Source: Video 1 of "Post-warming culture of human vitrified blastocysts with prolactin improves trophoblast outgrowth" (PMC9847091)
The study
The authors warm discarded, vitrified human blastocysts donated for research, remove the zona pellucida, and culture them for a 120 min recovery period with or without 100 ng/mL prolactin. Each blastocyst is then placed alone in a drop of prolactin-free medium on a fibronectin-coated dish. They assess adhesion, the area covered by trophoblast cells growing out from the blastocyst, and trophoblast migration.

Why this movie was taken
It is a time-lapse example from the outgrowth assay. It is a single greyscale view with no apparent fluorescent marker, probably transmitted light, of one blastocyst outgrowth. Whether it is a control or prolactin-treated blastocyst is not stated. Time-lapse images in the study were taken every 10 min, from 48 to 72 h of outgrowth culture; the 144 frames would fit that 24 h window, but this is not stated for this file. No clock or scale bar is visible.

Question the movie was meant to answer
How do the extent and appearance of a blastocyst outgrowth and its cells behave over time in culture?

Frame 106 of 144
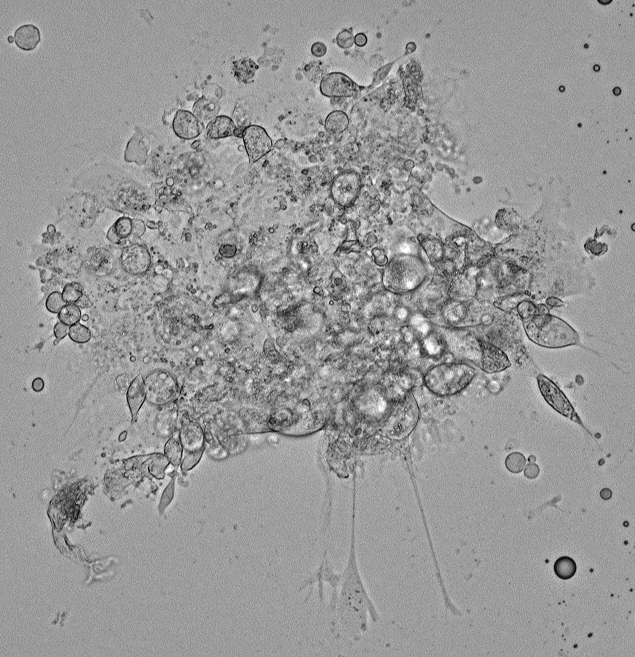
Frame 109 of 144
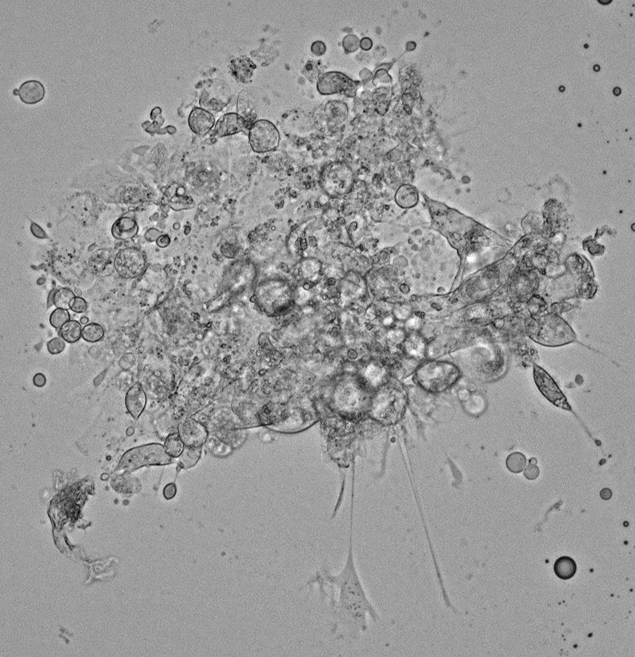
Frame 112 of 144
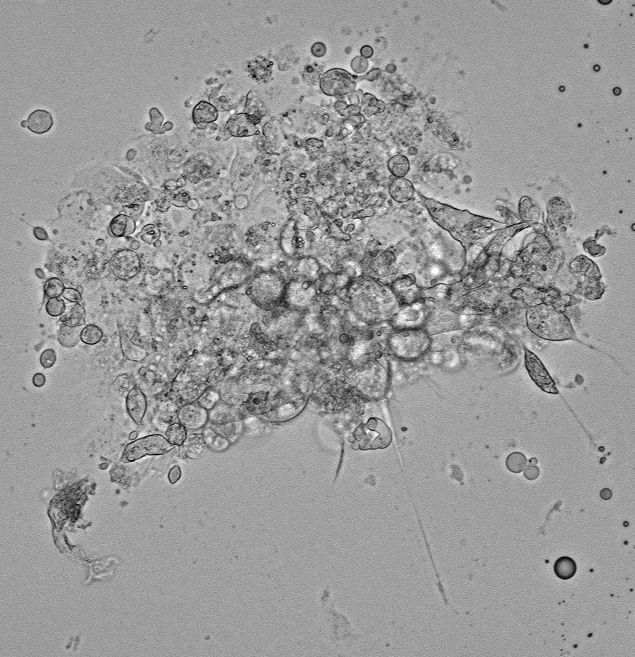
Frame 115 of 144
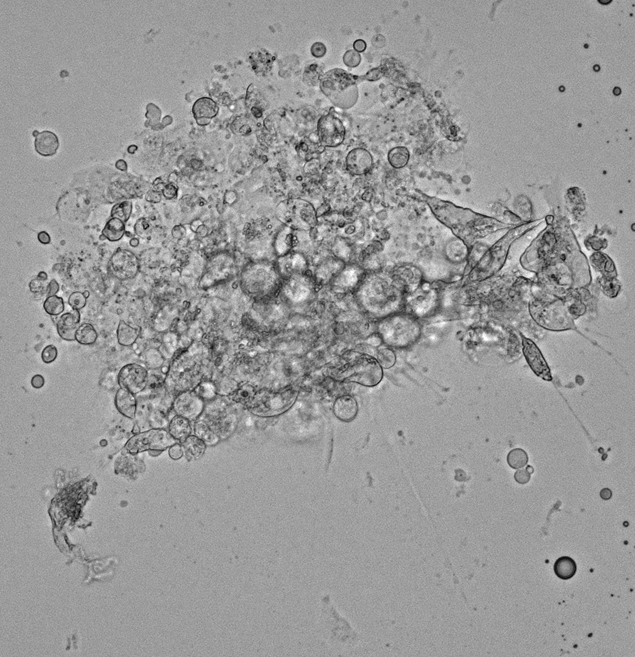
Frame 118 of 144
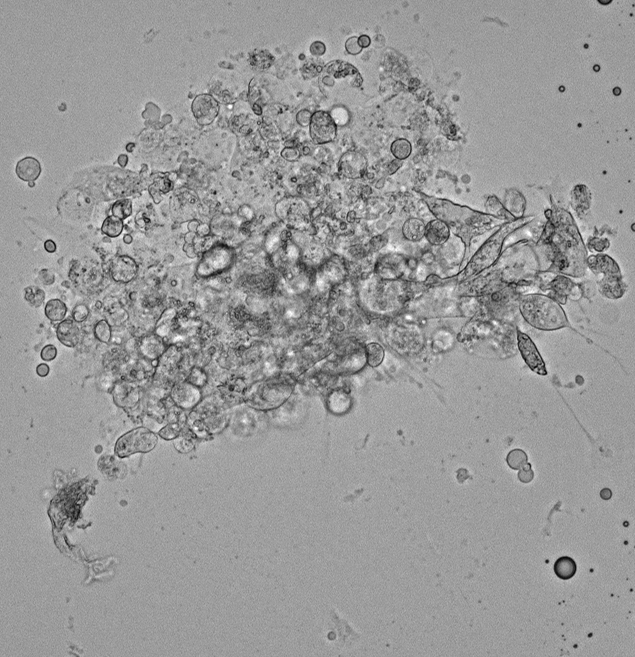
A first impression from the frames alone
The sheet retracts like active dewetting, with holes opening inside as well as edges recoiling. Seen: after a long plateau, margins recoil (90-102) and a smooth-edged opening appears inside the right flank at about 107-109. Further clear gaps open near 131-137, at least one later closes, and the remainder gathers into a thicker mass. Known: epithelial layers can shift from wetting to dewetting when contractility exceeds adhesion. Inference: the sequence matches a tissue-scale tension and adhesion balance being crossed, not only independent cell death. Death could still be what lowers adhesion.

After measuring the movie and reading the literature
Degenerating human embryo outgrowth recoils and tears
In one film of a degenerating human embryo outgrowth, the sheet holds its area, then pulls back on one side first and opens four gaps between its cells; some cells break up hours earlier, but not where the pull-back starts, so what triggers it is not known.

First, what could not be tested: there is one movie of one outgrowth, with no death marker, no inhibitor, no force measurement and no control. Cause is therefore open.

What is seen is clear. The outgrowth spreads until about frame 40, keeps a flat area to frame 94, then falls to 59 % of its plateau. Rim motion changes from outward to inward at frames 91-110. The lower margin recoils, leaving straight fibres on its old footprint and concave arcs between anchors. Four openings were followed: a slit at frame 98 that becomes a snapping cell bridge, the right-flank opening at 106-109, a left gap clear at 131, and a small upper-centre gap at 135. The last two are covered by about 140. None of the three openings measured reaches the texture of bare substrate, so these are partial tears with residue, not clean round holes. Drift, focus and repeated frames do not explain them.

The first reader called this active dewetting. Signs of tension support part of that. Retraction is one-sided, however: 4 of 8 sectors fall below 75 % of plateau, at frames 101 to 125, and 4 of 8 never do, though inflow of material into the NE sector blurs this measure. And some cells bleb and break up at the upper-right margin from frame 58, while area is flat.

That made a death trigger attractive, and I tested it. A visibly breaking-up cell sits beside 2 of 4 openings shortly before they appear. But rounded cells are common, and all four openings lie only somewhat nearer to one than the median tissue point, which chance can give with n = 4. The clearest early break-up lies in the NE, which does not retract strongly, and the south lobe, first to recoil, was not seen to bleb at its margin beforehand. So early cell break-up is shown; that it triggers the recoil is not. I favour a mixture of cell loss and sheet tension (about 55 %), with active dewetting of a mainly live sheet the main rival (about 30 %).

The source paper titles this file as outgrowth degeneration, defines that as more than 10 % area loss, plots its rate and suggests less apoptosis with prolactin; it does not describe tearing (remaining figures and supplements). A later study with the same criterion measured Annexin V. Hole opening and retraction with contractility tests are published for smooth muscle sheets. What is left as new is a description in one sample. A death dye with low-dose myosin inhibition would decide the cause.

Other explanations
A. Active dewetting of a mainly live sheet (contractility exceeding adhesion). About 30 %. For: coherent inward flow, south lobe recoiling before its own cells bleb, slits and taut edges, same visible order as smooth-muscle and RAS-epithelium sheets. Against: some cells break up about 30 frames earlier, 4 of 8 sectors do not retract strongly (uneven adhesion could also give this), the end mass is largely rounded cells, gaps are partial and covered over.
B. Independent cell death without sheet mechanics. About 8 %. For: blebbing, remnants. Against: whole-margin recoil, stretched bridges, arcs.
C. Environmental insult (light, evaporation) as the full account. About 6 %. Against: no brightness or focus step, gradual onset. Cannot be excluded as upstream cause without a control.
D. Imaging or segmentation artefact. About 1 %. Against: checks.

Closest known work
Nearest: PMC10008632 (opened in passages): smooth muscle sheets on fibronectin-coated glass open a hole by contractile tension, retract and tear off; blebbistatin slows or blocks it; most cells in the clusters are viable. Same visible sequence; differs in cell type, viability and in having the contractility test. 
PMC11039611 (opened in passages): same assay and >10 % criterion; degeneration 32 % vs 21 %, with fewer Annexin V-positive outer trophoblast cells after fatty-acid warming. Same sample kind; no tears or recoil in passages read. 
PMC9847091 (opened): this movie, as area loss. 
PMC8514103 (opened in passages): RAS-epithelium active dewetting, blocked by ROCK/myosin inhibitors. 
PMC12356271 (opened in passages): traction by implanting human and mouse embryos; no collapse in passages read. 
PMC3495911 (opened in passages): outgrowth assay only. 
Perez-Gonzalez 2019 (Nat Phys) seen only as a citation, not read. 
Left as new: the description of recoil and intercellular tearing in one degenerating human trophoblast outgrowth. The mechanism is not new and not shown here.

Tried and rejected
Claim in my first draft that cell death triggers the collapse: narrowed, because the distance test was not distinguishable from chance, the clearest early break-up was in a sector that did not retract strongly and the south lobe recoiled without prior blebbing of its margin. Automatic hole finding did not pick out opening 2 cleanly, because residue keeps texture; replaced by fixed polygons chosen by eye. Lag-6 correlation for static residue uninformative. Ring detector noisy and blind to large cells; the wider-radius version finds the known lysing cell. Flow after frame 110 inconsistent. No absolute sizes: no scale bar or clock.

